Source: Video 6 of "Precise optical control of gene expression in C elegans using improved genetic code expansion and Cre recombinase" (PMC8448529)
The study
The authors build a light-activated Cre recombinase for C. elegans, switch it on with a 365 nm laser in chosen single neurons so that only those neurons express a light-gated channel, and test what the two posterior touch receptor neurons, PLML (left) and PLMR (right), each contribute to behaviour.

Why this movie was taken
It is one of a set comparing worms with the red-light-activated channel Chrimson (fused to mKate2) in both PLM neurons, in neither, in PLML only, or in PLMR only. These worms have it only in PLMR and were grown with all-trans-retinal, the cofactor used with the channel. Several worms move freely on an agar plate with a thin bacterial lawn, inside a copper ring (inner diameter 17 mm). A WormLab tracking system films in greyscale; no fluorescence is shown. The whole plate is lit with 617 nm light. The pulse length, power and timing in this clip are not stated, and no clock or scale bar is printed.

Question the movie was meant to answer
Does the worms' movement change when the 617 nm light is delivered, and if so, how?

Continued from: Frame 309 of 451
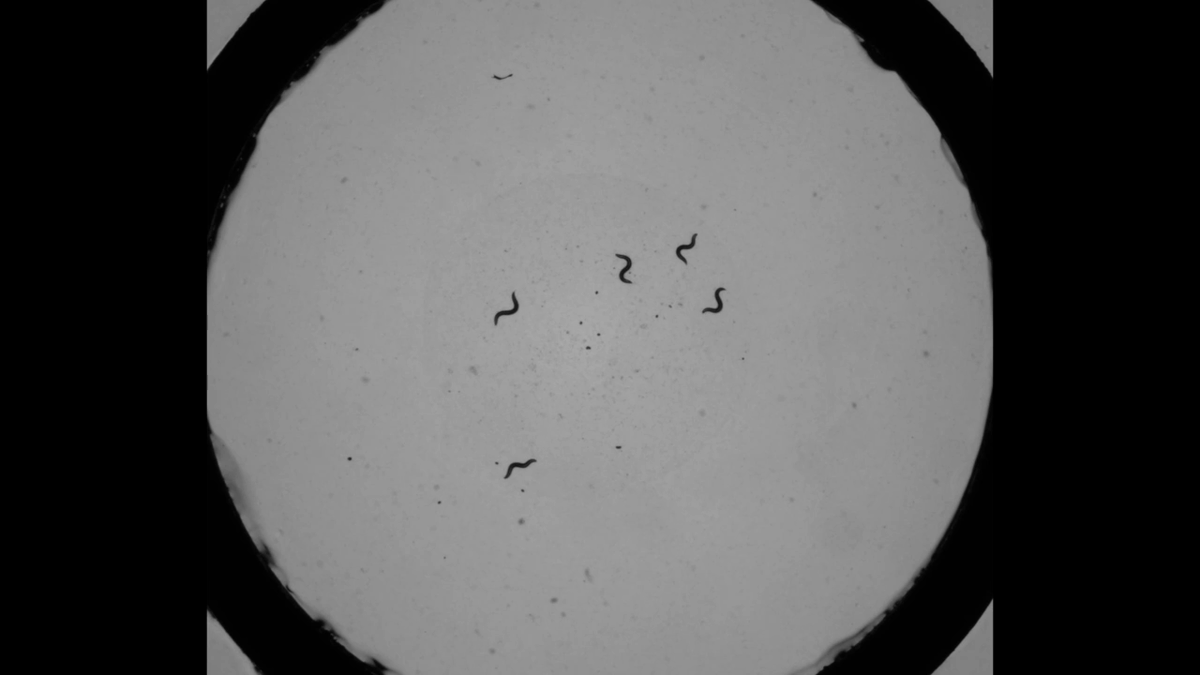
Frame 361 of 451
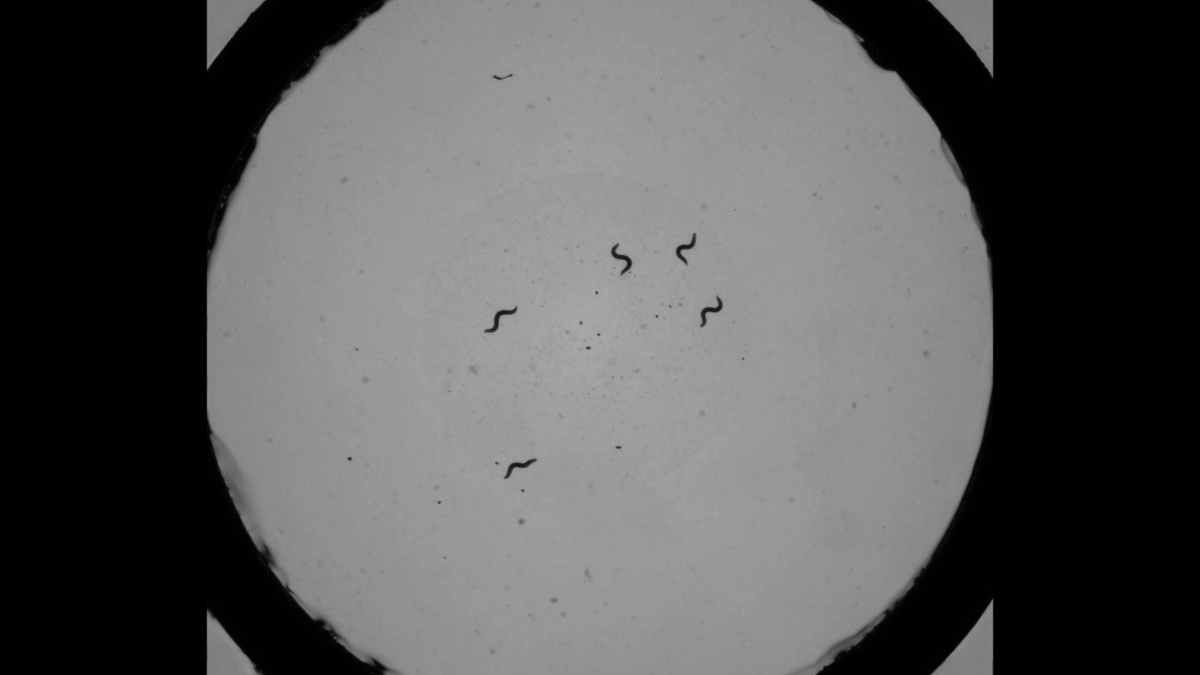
The worms have split into two states: three still crawl forward and two have stopped advancing. The left, central and outermost worms each move about three tenths of a body length along their tracks. Each head swings into a new bend while the rest of the body threads through the earlier ones, so head-to-tail muscle waves continue without a visible reversal. The left and outermost worms have slowed to roughly two thirds of their previous pace, while the central worm holds its own, and all three still exceed the baseline creep. The central worm's right-hand neighbour keeps its body bends fixed and only re-poses its head tip. The fifth animal stays put, so muscle tone persists without wave propagation.

Weakening PLMR drive, as the light ends or the response adapts, could leave each worm's on-food state to decide whether PVC and AVB keep forward motor neurons active. That is a guess, because light state is unknown. The slow persistence in only some worms could equally be spontaneous crawling, so it adds little evidence that PLMR alone is sufficient.

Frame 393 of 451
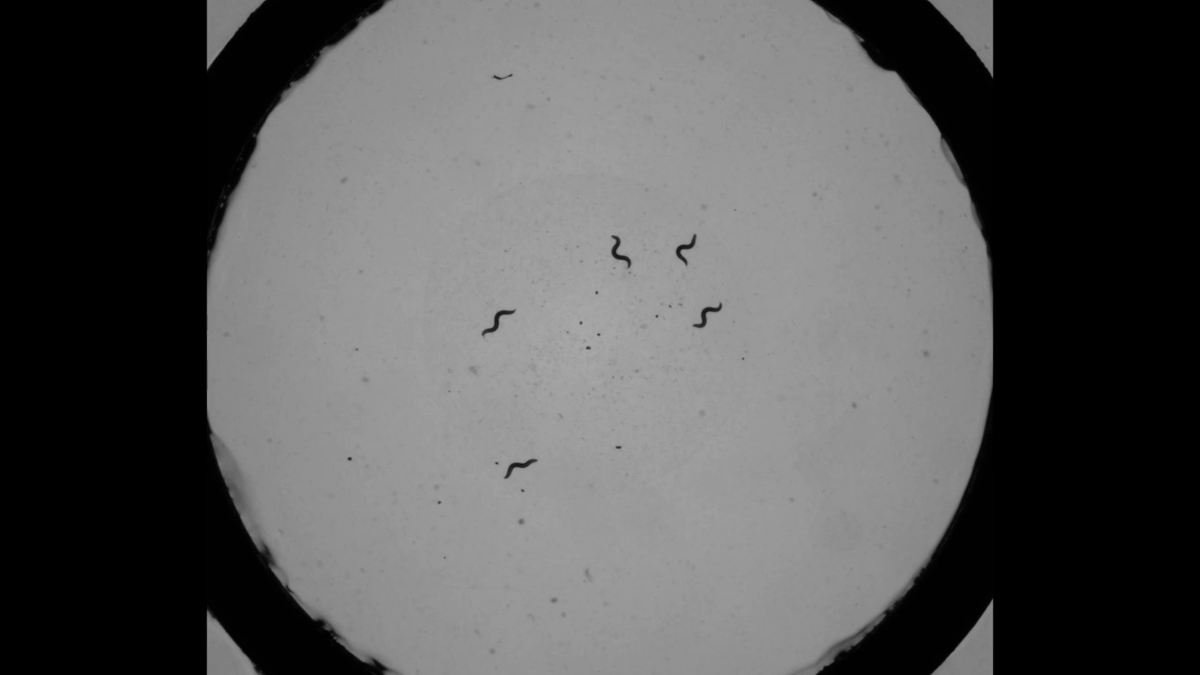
The same three worms keep crawling forward and the same two stay almost still, so the group remains split instead of returning together to baseline. The central worm advances by about a fifth of a body length along its track: its head first extends, then curls toward the opposite side while the tail is drawn up. The outermost worm covers about a sixth, swinging its head sideways, and the left worm manages less than a tenth while its head begins a new bend. Neck muscle is therefore probably still starting alternating bends that pass backward, with no reversal in these three.

The left worm has slowed to near its own baseline creep. The outermost has eased a little further, to about half its early pace, while the central worm roughly holds its pace. A PLMR drive fading alike in all animals would not by itself explain this spread. Each worm's on-food state probably now sets its forward drive, and spontaneous crawling could explain it equally well.

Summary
In *C. elegans*, tail touch excites the PLM neurons. From other work, they couple to PVC through gap junctions (PMC4807823), and lighting Chrimson in posterior touch neurons makes worms sprint forward (PMC8827482). Here light should open Chrimson in PLMR alone, replacing touch.

From frames 1 to 157, five adults on or near food dwelt, re-posing their heads or creeping. The left worm made one small reversal and then crept back. The LED caption began at about frame 152. At 161, three worms stepped headfirst at once, each farther than in any baseline step, and the central worm joined by 165. The view refreshes only every four frames, so the still frames between are repeats, not pauses. By 229 these four had slid headfirst by about four to seven tenths of a body length since 157. The left and outermost held their early pace to about 300, the central eased, and its right-hand neighbour fell to baseline creep. Three kept crawling to 393, more slowly, ending over one body length from their frame 157 positions. The fifth slid slowly about 0.15 body lengths toward its probable tail, mostly between 157 and 240, then stopped.

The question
The movie answers yes for these worms: four of five switch from near-stationary dwelling to forward crawling just after the light cue. Frames 157, 161 and 169 show the onset, 173 to 229 the sustained run, and 309 to 393 persistence in three. Median headfirst movement rose from 0.01 body lengths in the 48 frames before 157 to 0.46 in the 48 after. The companion movies show the same cue. Mock-treated worms did not change (0.00, then -0.01; none of five accelerated), which argues against a general response to red light. Worms with Chrimson in both PLMs rose from 0.07 to 0.50, and PLML-only worms from 0.02 to 0.27, more unevenly. This fits PLMR alone being enough to promote forward crawling, with PLML also effective. However, each condition is one plate of five or six worms, so left and right cannot be ranked. The caption does not report true light timing, and heads are inferred from blunter, paler ends.

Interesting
1. Three worms kept crawling long after the caption faded, which mock-treated worms as a group did not do. PLMR may trigger a self-sustaining forward or roaming state, or the light may have stayed on. Confidence is low on which. Timed pulses of different lengths, with calcium imaging of PLMR, PVC and AVB, would tell.

2. The fifth worm did not run forward but backed slowly, and the neighbour stopped early. The backing seems to begin slightly before the caption, and one mock-treated worm backs by a similar amount, so it may be spontaneous. Chrimson level, retinal uptake or arousal state could differ. Measuring mKate2 in PLMR after tracking, then touching the tail of weak responders, would separate a weak channel from an unresponsive circuit.

3. New bends appeared at the heads near onset, although PLMR's cell body is in the tail. Command neurons may recruit head motor circuits early, or ordinary head steering, already seen at baseline, may coincide. Confidence is low to moderate. Higher-magnification, faster filming of body curvature, with and without PVC or AVB ablated, would show where the wave starts.

